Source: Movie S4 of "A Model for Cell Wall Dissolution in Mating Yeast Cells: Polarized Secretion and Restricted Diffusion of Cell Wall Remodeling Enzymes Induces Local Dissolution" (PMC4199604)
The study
The authors treat haploid budding yeast (Saccharomyces cerevisiae) with mating pheromone while the cells are held against impermeable surfaces, and ask how the cell wall is controlled during mating.

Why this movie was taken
It tests the effect of changing the osmolarity of the medium. MATa bar1Δ cells, which lack the protease that breaks down α-factor, are trapped in a microfluidic flow chamber between a silicone ceiling and a glass floor about one cell height apart. Medium with 50 nM α-factor and 1 M sorbitol, which raises the external osmolarity, flows through for five hours; it is then replaced by medium with 50 nM α-factor and no sorbitol for two hours. Single panel, differential interference contrast (grey, no fluorescent marker), 20x lens, room temperature, one image every 10 min. The printed clock runs from 0:00 to 7:00 (h:min); the last frame is labelled "-Sorbitol". Scale bar 10 µm.

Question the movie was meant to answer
How do the confined, pheromone-treated cells look and behave over time in sorbitol, and does anything change when the sorbitol is removed?

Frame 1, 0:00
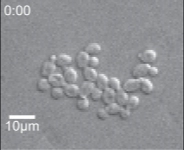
These are haploid MATa budding yeast in asynchronous vegetative growth, at the start of their pheromone response. Each cell is a protoplast under turgor, held in by a wall of glucan, mannoprotein and a little chitin; to grow, it must loosen and rebuild that wall locally without letting it fail. From other work, α-factor binds the receptor Ste2, and a G protein and MAP kinase cascade then arrest the cell in G1 through Far1 and direct Cdc42, actin and secretion to one site, where a mating projection grows. Without Bar1, these cells cannot degrade the pheromone, so 50 nM should give a strong, lasting signal.

The experiment asks whether wall control during this response copes with confinement between two surfaces. Sorbitol at 1 M lowers the water potential difference across the membrane and so the load on the wall, at least until the cells accumulate glycerol through the Hog1 pathway; its later removal should raise turgor abruptly.

For now the cells are round to oval, several carry small or large buds, and none has a clear projection, so the mating programme has not yet reshaped them. Smooth, high-relief outlines suggest intact cells; the depressions inside some are probably vacuoles. No ghosts of lysed cells are evident.

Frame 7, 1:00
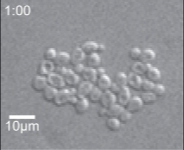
Growth and division still dominate, and G1 arrest is not yet evident. The tiny bud on the uppermost right-hand cell barely changes for half an hour, then swells to nearly its mother's size by 1:00. New small outgrowths emerge late, including one on the cell at the top of the cluster at 0:50. Their round shape and narrow necks suggest buds rather than mating projections, though the smallest are ambiguous. Known biology offers an explanation: once past Start, G1 cyclin-Cdk activity dampens pheromone signalling, so committed cells finish their cycle first. The late buds probably come from such cells, delayed by room temperature or osmotic stress, or from incomplete early arrest.

Expansion in 1 M sorbitol implies that enough turgor remains, probably through glycerol accumulation, to stretch newly made wall. Central depressions become clearer in many cells, perhaps enlarging vacuoles, though a focus shift could contribute. The cluster spreads as cells grow and push neighbours aside; none visibly lyses.

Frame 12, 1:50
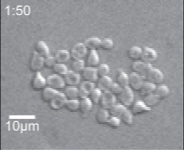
The pheromone programme is now reshaping part of the population: several unbudded cells have switched from rounded growth to growth from one site. The cell at the lower right edge tapers by 1:10 and has a sharp tip by 1:50. The cell beneath the top budded pair becomes pear-shaped by about 1:30, and one at the left edge sharpens soon after. These are mating projections, probably built by Cdc42-directed actin and secretion delivering wall enzymes and membrane to the tip. They point in different directions, as expected if uniform α-factor leaves the site to internal cues.

Other cells are still finishing a cycle. The outgrowth on the topmost cell swells into a large round body with a narrow neck, which confirms a bud. This staggered response fits cells having met the pheromone at different cycle stages.

Tip growth shows that the wall can yield locally in sorbitol without obvious failure. A few cells look flat and faint, but focus could explain that, and I see no clear lysis.

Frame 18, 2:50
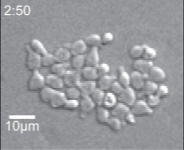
The pheromone response has spread through much of the cluster. The upper left-edge cell extends a narrow projection, the pear-shaped cell below the top pair lengthens, and inner cells grow tapered or angular as they push between neighbours. The lower-right cell broadens behind its tip, so wall is also being added along its flank. I see no clear new round of budding, consistent with G1 arrest.

From 2:20, individual cells change abruptly, each within one 10-min step. The right member of the upper-right pair and a pointed cell at the lower edge become strongly refractile at 2:20 and stay so. A small cell at the lower left follows at 2:30; at 2:40 an interior cell becomes a bright ring with a dark centre, and two neighbours at the right edge condense. Most of their neighbours remain smooth, which argues against a general focus shift. These cells have probably lost water, perhaps after wall or membrane damage let glycerol leak into the hyperosmotic medium. Death is plausible but unproven, and none becomes a flat ghost. Brightness alone is not enough: the round cell at the top and the small cell beside the pear-shaped one brighten at 2:50 with no clear loss of size.

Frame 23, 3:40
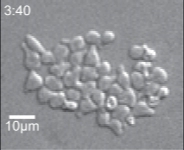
Most arrested cells keep building wall at their polarity sites. The upper-left cells extend their projections outward, the pear-shaped cell below the top pair widens at its base, and the tapered lower-right cell lengthens its tip. This slow, continuous growth implies that these cells still hold turgor and secrete wall material in sorbitol. I see no clear new buds, as expected if G1 arrest holds.

Loss of volume is a separate, sudden process: the oblong cell beneath the upper-right pair collapses by 3:00 into a small, refractile, angular remnant and does not recover. The earlier condensed cells also stay shrunken. That persistence suggests loss of membrane integrity and probably death, with sorbitol perhaps limiting the swelling expected in dilute medium. In companion movies of the same strain in pheromone without sorbitol, the cells marked as dying likewise shrink abruptly, turn refractile and never recover, which strengthens this reading. Two inner cells become grainy or irregular near 3:30, but crowding makes their fate unclear.

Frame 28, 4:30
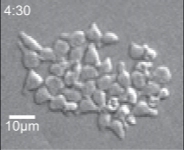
Late-responding cells now enter the projection programme while earlier ones keep extending. The two round cells at the top, a mother and its former bud, both polarise: one peaks by 4:00 and is sharply pointed by 4:30, the other tapers outward from about 4:10. The small cell beside the pear-shaped one also grows a tip, and the left member of the upper-right pair develops a corner. Probably these cells reached G1 later, so Cdc42 and secretion were redirected later. The left-edge projections and the one on the lowest cell lengthen, so many cells still hold turgor in sorbitol.

Sudden condensation also continues. Between 4:20 and 4:30 a broad cell near the lower edge shrinks to a compact refractile body. A cell above it brightens in the same step but keeps much of its outline, so a focus or tilt change could explain it. Most neighbours keep their shape. Older shrunken cells do not recover, which strengthens the case for death. Sorbitol therefore seems not to protect every cell, though the frames cannot show whether wall or membrane failed first.

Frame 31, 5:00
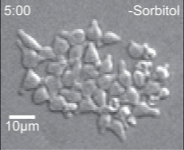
The pheromone programme is still running as the sorbitol is withdrawn. The topmost cell and the small cell beside the pear-shaped one lengthen narrow tips, the lower-right projection extends, and a rounded cell in the upper left begins to peak, so these cells still hold turgor and direct wall synthesis to one site. The topmost tip advances about 1 µm in this half hour.

Individual cells also keep failing. The oval cell below the angular remnant becomes compact and refractile by 4:40. The round right-edge cell shows its failure in stages: by 4:40 its smooth upper rim turns fuzzy and lower in relief with a small lump on it, the lump stands out at 4:50, and by 5:00 the cell has shrunk abruptly with the lump still attached. The lump could be a new projection, but its arrival together with the fading rim suggests a local breach with material pushed out; this is a guess. The decline starts before the "-Sorbitol" label, so it belongs with the sporadic losses in sorbitol, not the osmotic step. No general swelling or lysis is visible at 5:00.

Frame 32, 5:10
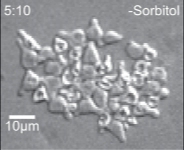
Removing the sorbitol triggers a wave of cell failure: within one 10-min step about a dozen of the thirty or so smooth cells lose their contours and volume, against about ten losses over the preceding 160 min. The small cell beside the pear-shaped one collapses to a thin remnant with debris at its base, and the lowest pair's left member becomes a hollow ring. An upper-left projection cell, the rounded cell beside it and several interior cells turn refractile, shrunken or dark-centred. Survivors also gain contrast, probably because the medium's refractive index falls, so brightness alone does not mark failure.

The likely sequence is that water rushes in, turgor jumps before enough glycerol can leave, and wall thinned or loosened by pheromone-driven remodelling gives way; contents then leak and the stretched wall recoils. In other work, Fps1 opens within seconds of an osmotic drop and is needed to avoid bursting (PMC2773846). The rupture site and any brief swelling are not resolved, and the cluster's edge does not jump outward. Several older condensed remnants open into broader, grainier rings, as if they took up water passively.

The pear-shaped cell, topmost cell and its former bud stay smooth, so shock is not uniformly lethal. Three other cells show dark centres or mottling but keep their outline, so their fate is undecided.

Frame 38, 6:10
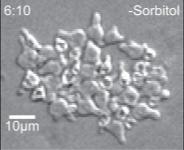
The wave of failure has passed, and the cells that survived the drop in osmolarity recover and carry on with the pheromone programme. The dark centres and mottling that marked three cells just after the step, two at the lower right and one at the left edge, fade by about 5:40, probably as glycerol leaves and volume is restored. Outward spread of the cluster nearly stops between 5:10 and 5:30 and then resumes more slowly, which suggests a brief growth pause; in other work, wall stress depolarises actin through Rho1 and Pkc1 (PMC2699537).

The topmost cell still lengthens its projection, by roughly 2 µm over the hour, so it holds turgor and secretes wall at its tip. Several survivors open new growth sites: the left member of the upper-right pair extends a lobe toward the cluster from about 5:30, and the former bud raises a second peak from about 5:40 while its old tip stays as a corner. The pear-shaped cell widens near its apex late on. In bar1Δ cells in high α-factor, second projections are common after several hours (PMC2586657), probably as Cdc42 polarity relocates.

Collapsed cells do not recover, but new failures are now sparse: the left-edge cell that had cleared turns shrunken and refractile between 6:00 and 6:10. That burst-then-lull fits an acute turgor jump that killed the weakest walls.

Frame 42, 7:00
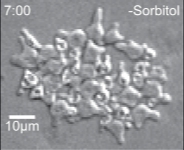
The surviving cells keep G1-arrest behaviour, with no clear new buds, and continue to relocate wall growth two hours after the sorbitol was withdrawn. The pear-shaped cell turns its apex into a sideways tip from 6:20 to 7:00, a broad left-edge cell pushes out a lobe by 6:40, and the tapered lower-right cell adds a second, downward projection, visible by 6:40 and longer by 7:00. The lower-left cell also lengthens a narrow outgrowth away from the cluster. The topmost cell and its former bud extend narrow tips. Cdc42 has probably moved to new sites in the cells with new projections, which must have regained workable turgor.

Failure continues at a low rate. Between 6:30 and 6:40 an elongated interior cell, smooth until then, collapses into a small refractile ring and stays so. By 7:00 the body of the lower-left cell turns grainy and pitted behind its outgrowth; this may be early failure, but the movie ends before its fate is clear. Such late deaths, long after the osmotic step, look more like the sporadic losses in sorbitol than acute shock, and probably reflect continuing wall remodelling under load.

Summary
Haploid yeast responding to α-factor must loosen and rebuild the wall at one site while turgor presses against it. From other work, Ste2 signalling arrests cells in G1, and Cdc42 directs secretion to that site. During the first hour in sorbitol, cells finished cycles they had already begun, and their buds swelled. From about 1:10, cells tapered into projections, with different cells starting at different times until about 4:30. New budding was no longer evident by about 2:50. Growth in 1 M sorbitol implies that cells kept workable turgor, probably by accumulating glycerol.

From 2:20, individual cells abruptly turned shrunken and refractile and stayed so, about ten by 5:00; a few others only brightened briefly. At 5:10, just after sorbitol withdrawal, about a dozen of the thirty or so smooth cells collapsed within one 10-min step. A turgor jump probably broke walls already weakened by remodelling. Outward growth paused for about 20 min, then survivors extended projections and often opened second sites from about 5:30 to 7:00, while failures became sparse again.

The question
In sorbitol, confined cells first bud, then form mating projections, and most stay smooth through 5:00, with scattered failures from 2:20 (compare 1:50 and 4:30). Removing sorbitol changes this: between 5:00 and 5:10 many cells collapse together, while others survive and keep growing to 7:00. The movie answers the descriptive question clearly.

It answers the cause only partly. Three companion movies show the same strain in pheromone without sorbitol: twelve of roughly forty cells are marked as dying within five hours, the first at 1:20 to 1:50, with the same shrunken, refractile look. Death therefore does not need an osmotic step. In sorbitol the first losses come later, but the share lost by 5:00, about a quarter, is not clearly lower, so one movie cannot show how strongly sorbitol protects. The wave on withdrawal is the better evidence that sorbitol supports weakened walls. There is no step without pheromone and none on unconfined cells, so shock, pheromone remodelling and confinement cannot be fully separated. Without a viability marker, death is inferred, and crowding and focus make counts approximate.

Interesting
Survivors relocate growth after the shock: the former bud raises a second peak, the pear-shaped cell turns its apex sideways and the lower-right cell adds a second projection. I am confident of the new sites, but the shock is probably not needed: a cell in a companion movie grows a second projection without it, and bar1Δ cells in high α-factor commonly do so within about six hours (PMC2586657). Imaging Cdc42 or Bem1 with and without the osmotic step would test this.

The shock is selective, but position does not obviously explain it: about a third of smooth edge cells and two fifths of interior cells fail, too close to call. Differences in wall strength or in glycerol export through Fps1 are other candidates. Confidence is low. Comparing isolated and clustered cells, and fps1Δ cells, would help.

Failed cells shrink even in sorbitol, which suggests leakage followed by wall recoil. One right-edge cell loses its crisp rim and gains a lump at 4:40, 20 min before it collapses, which hints at a local breach. Some old remnants broaden when sorbitol leaves, so they may still take up water. Confidence is moderate for leakage and low for the breach site. Propidium iodide, cytosolic GFP and imaging every few seconds would show whether leakage comes first and where it begins.

